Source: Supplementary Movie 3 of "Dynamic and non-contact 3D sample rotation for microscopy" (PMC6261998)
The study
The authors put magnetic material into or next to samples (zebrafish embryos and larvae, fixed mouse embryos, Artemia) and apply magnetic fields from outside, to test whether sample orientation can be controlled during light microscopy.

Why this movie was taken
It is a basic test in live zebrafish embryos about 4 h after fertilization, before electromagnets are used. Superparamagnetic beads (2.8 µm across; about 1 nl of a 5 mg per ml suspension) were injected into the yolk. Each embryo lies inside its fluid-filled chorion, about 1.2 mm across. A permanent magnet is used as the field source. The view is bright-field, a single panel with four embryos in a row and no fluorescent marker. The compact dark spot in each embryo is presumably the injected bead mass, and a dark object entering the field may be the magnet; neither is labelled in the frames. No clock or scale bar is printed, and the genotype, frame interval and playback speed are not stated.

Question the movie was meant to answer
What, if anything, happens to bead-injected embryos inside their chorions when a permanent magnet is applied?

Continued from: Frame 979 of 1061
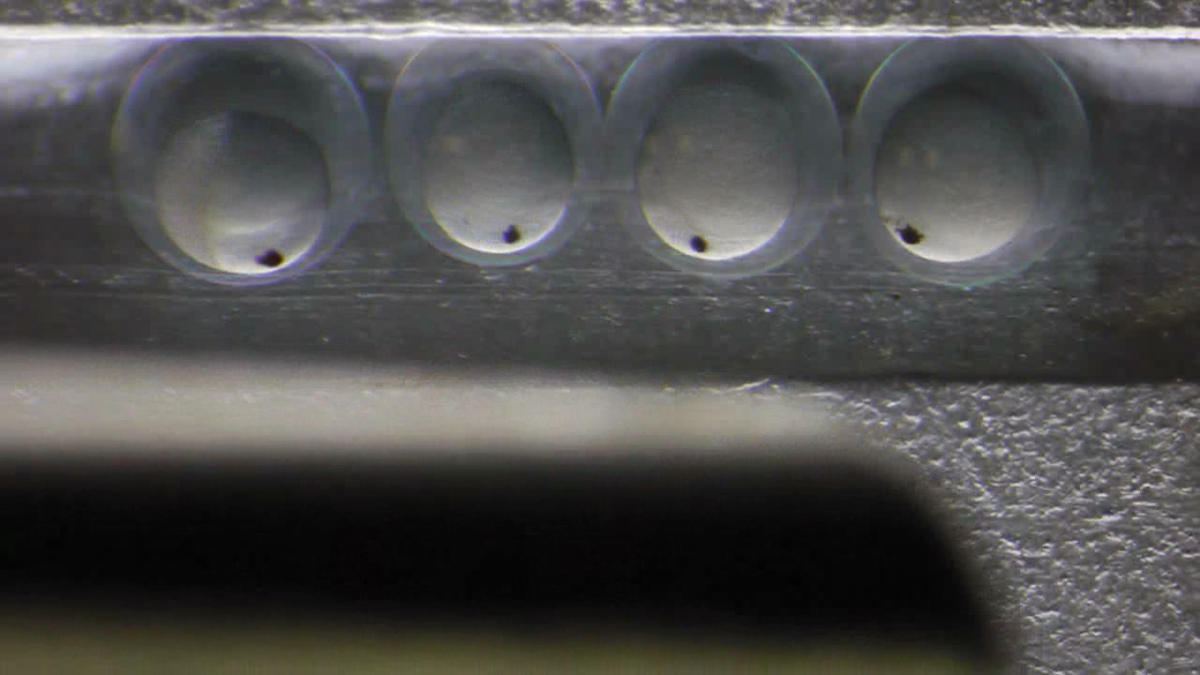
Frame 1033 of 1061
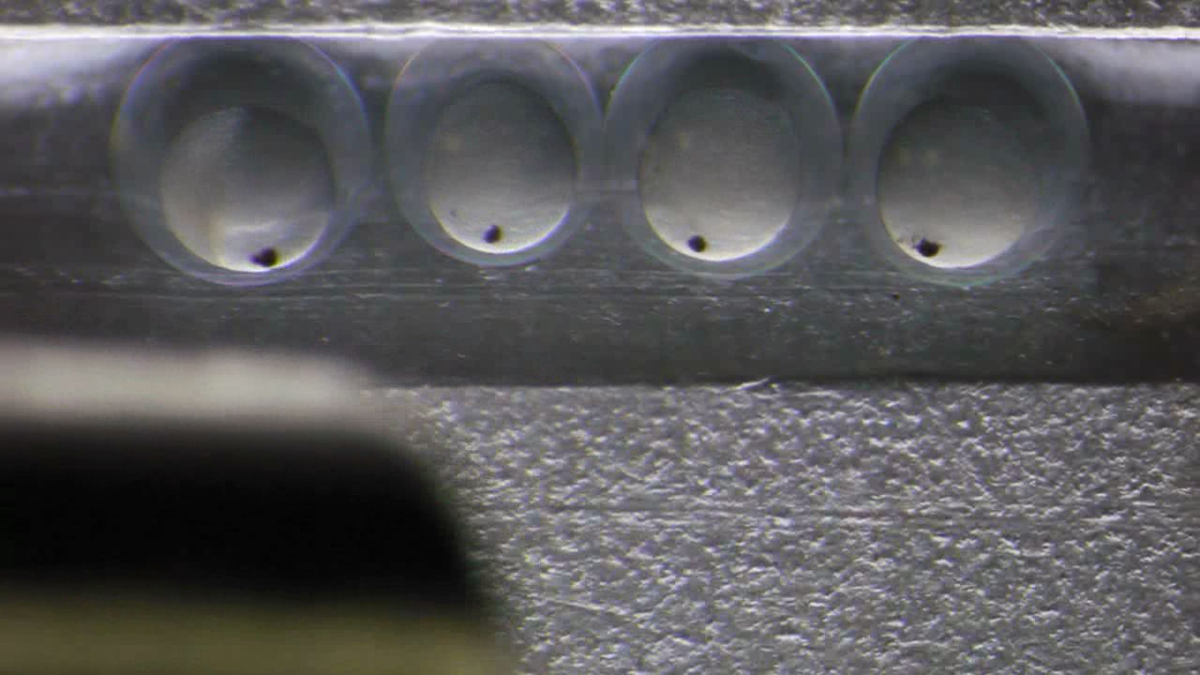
The embryos go through yet another out-and-back rotation as the presumed magnet's end slides past the fourth embryo, out of view, and back to the second. Outward, all four loads swing toward the fourth embryo's side; the first two slow early, while the fourth keeps turning and travels farthest. On the return the third and fourth reverse first, then the second, and the first only at the close, when it turns abruptly. The second also turns fastest then, as the end reaches it, so the response again follows the local field direction.

The first and third loads roughly regain their starting orientation and the second overshoots. The fourth remains short although the end has now passed far beyond it, probably because drag slows its turn as the pull weakens with distance.

After many cycles the loads remain compact near the yolk margin and the bodies smooth, so the yolk probably still anchors the beads while the embryos rotate within stationary chorions. The third's pale patch and the second's speck still recur with each swing, but the fourth's dark dot and pale band no longer reappear, so its roll has not been undone. The movie cannot show whether development continues normally, and without a bead-free embryo beside them, the beads' role rests on this consistent tracking.

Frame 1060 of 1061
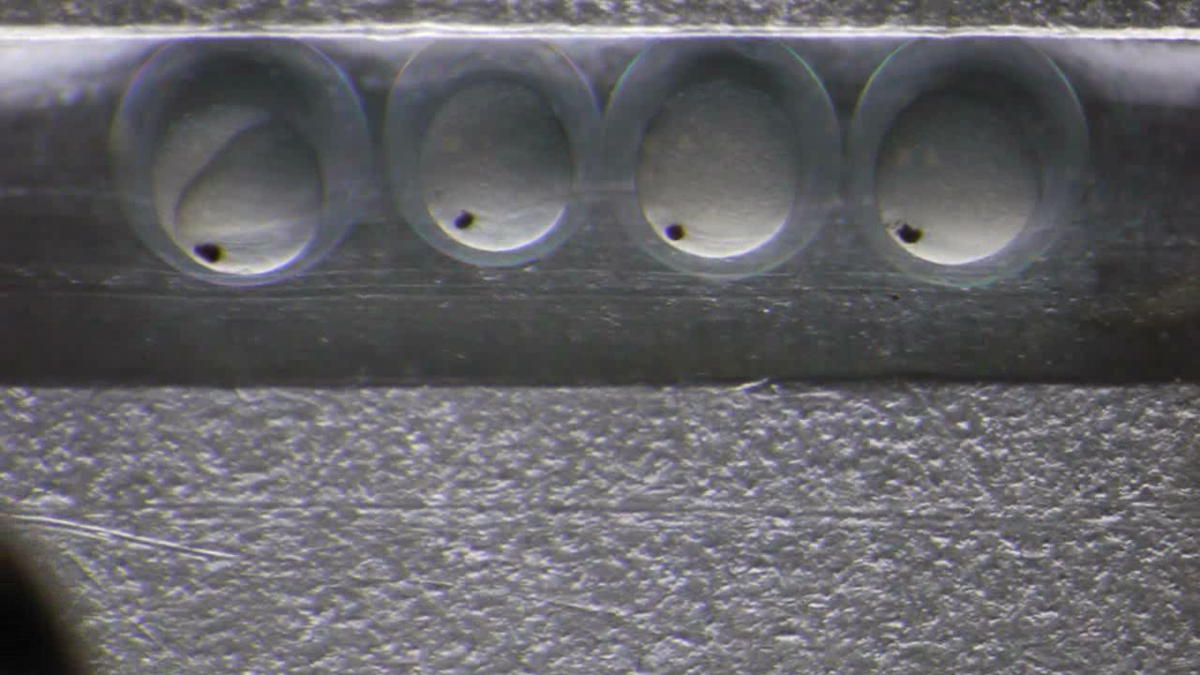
The embryos make one last turn as the presumed magnet's end withdraws past the first embryo until only its corner remains in view. All four loads swing toward the first embryo's side, farthest in the first and progressively less along the row. The first two turn fastest early and then slow, while the fourth turns little but steadily. All keep creeping after the end has almost stopped. The fourth's continued turning supports the view that it was still short earlier because drag had left its turn unfinished.

In the first embryo, the curved boundary sharpens around the paler crescent as the load swings, again favouring whole-body turning with some roll. The first two bodies also shift slightly the same way within stationary chorions.

Overall, bead-loaded embryos can probably be turned repeatedly inside intact chorions, with the load sent back and forth between the same positions and no visible yolk rupture. The load direction is reversible, but the full orientation of the body need not be: the fourth embryo has rolled about its load over the cycles, as a single pulled point would allow. Because the movie ends with the magnet still nearby, it does not show whether they hold orientation once the field is gone.

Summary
Four zebrafish embryos float in perivitelline fluid inside chorions, each carrying a compact presumed bead mass in its yolk. A superparamagnetic load should be pulled only while a field is applied. If the yolk holds it off-centre, that pull becomes a torque on the whole embryo. Frame numbers stand in for time, because the interval is unstated.

From frames 1 to 82 the embryos rested in differing orientations, unmoved by a passing shadow. The loads began to creep at about frame 150, turned fastest near 187 as the presumed magnet closed in, and by 217 all four lay on the side facing it. From then until frame 1060 the loads swung back and forth as its end slid along the row. They generally responded in sequence, starting with the embryo nearest the end, so neighbours sometimes turned in opposite directions (frame 649). Embryos lagged and crept, probably through viscous drag. Landmarks moving with the loads favour whole-body rotation. The bodies also shifted toward the magnet, while chorions stayed put and no yolk rupture was visible. The fourth embryo also rolled progressively about its load from cycle to cycle.

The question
When the presumed magnet comes close, bead-injected embryos turn inside their stationary chorions until their loads lie on its side, then turn repeatedly as it moves. The direction of the load is reversible; the roll of the body about it is not always. The movie answers the question partly: the response is clear, but its cause is less so. Frames 1 and 217 show the initial alignment, frames 532, 796 and 1060 show reversals, and frame 649 argues against a common jolt. Every embryo offers a landmark that moves with its load: the first's boundary, the second's yolk speck, the third's pale patch and the fourth's band and dot. The movie lacks bead-free embryos and a non-magnetic object as controls. It does not test developmental health, or whether orientation holds once the field is removed.

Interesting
First, the fourth embryo's load returns to the same place each cycle, but its dark dot moves step by step to the margin and its pale band spreads and fades (compare 333, 495, 621, 769 and 885). The dot keeps nearly the same spacing from the load, so the beads are probably anchored while the body rolls about them. I am fairly sure of the change and moderately sure of this reading, since slow slip of the load is hard to exclude in one view. A second view, or fluorescent yolk tracers followed in three dimensions, would test it. A second bead site might fix the roll.

Second, embryos lag and keep creeping, and differ in how far they turn (frames 751 and 922). Perivitelline drag probably sets the lag, but load size, load position and distance from the magnet also differ. I am fairly sure of the lag and less sure of its cause. Step changes in a calibrated uniform-gradient field, with fluid viscosity measured, would separate these.

Third, the first embryo's curved boundary encloses a paler crescent that appears and fades with rotation (visible at 532 and 1060, indistinct at 796). It is probably blastoderm seen side-on, since a cap on its yolk has this shape at about 5 h, and it could reveal the load's position relative to the animal pole. A membrane or nuclear label would test it, and raising these embryos beside controls would show whether turning affects epiboly.

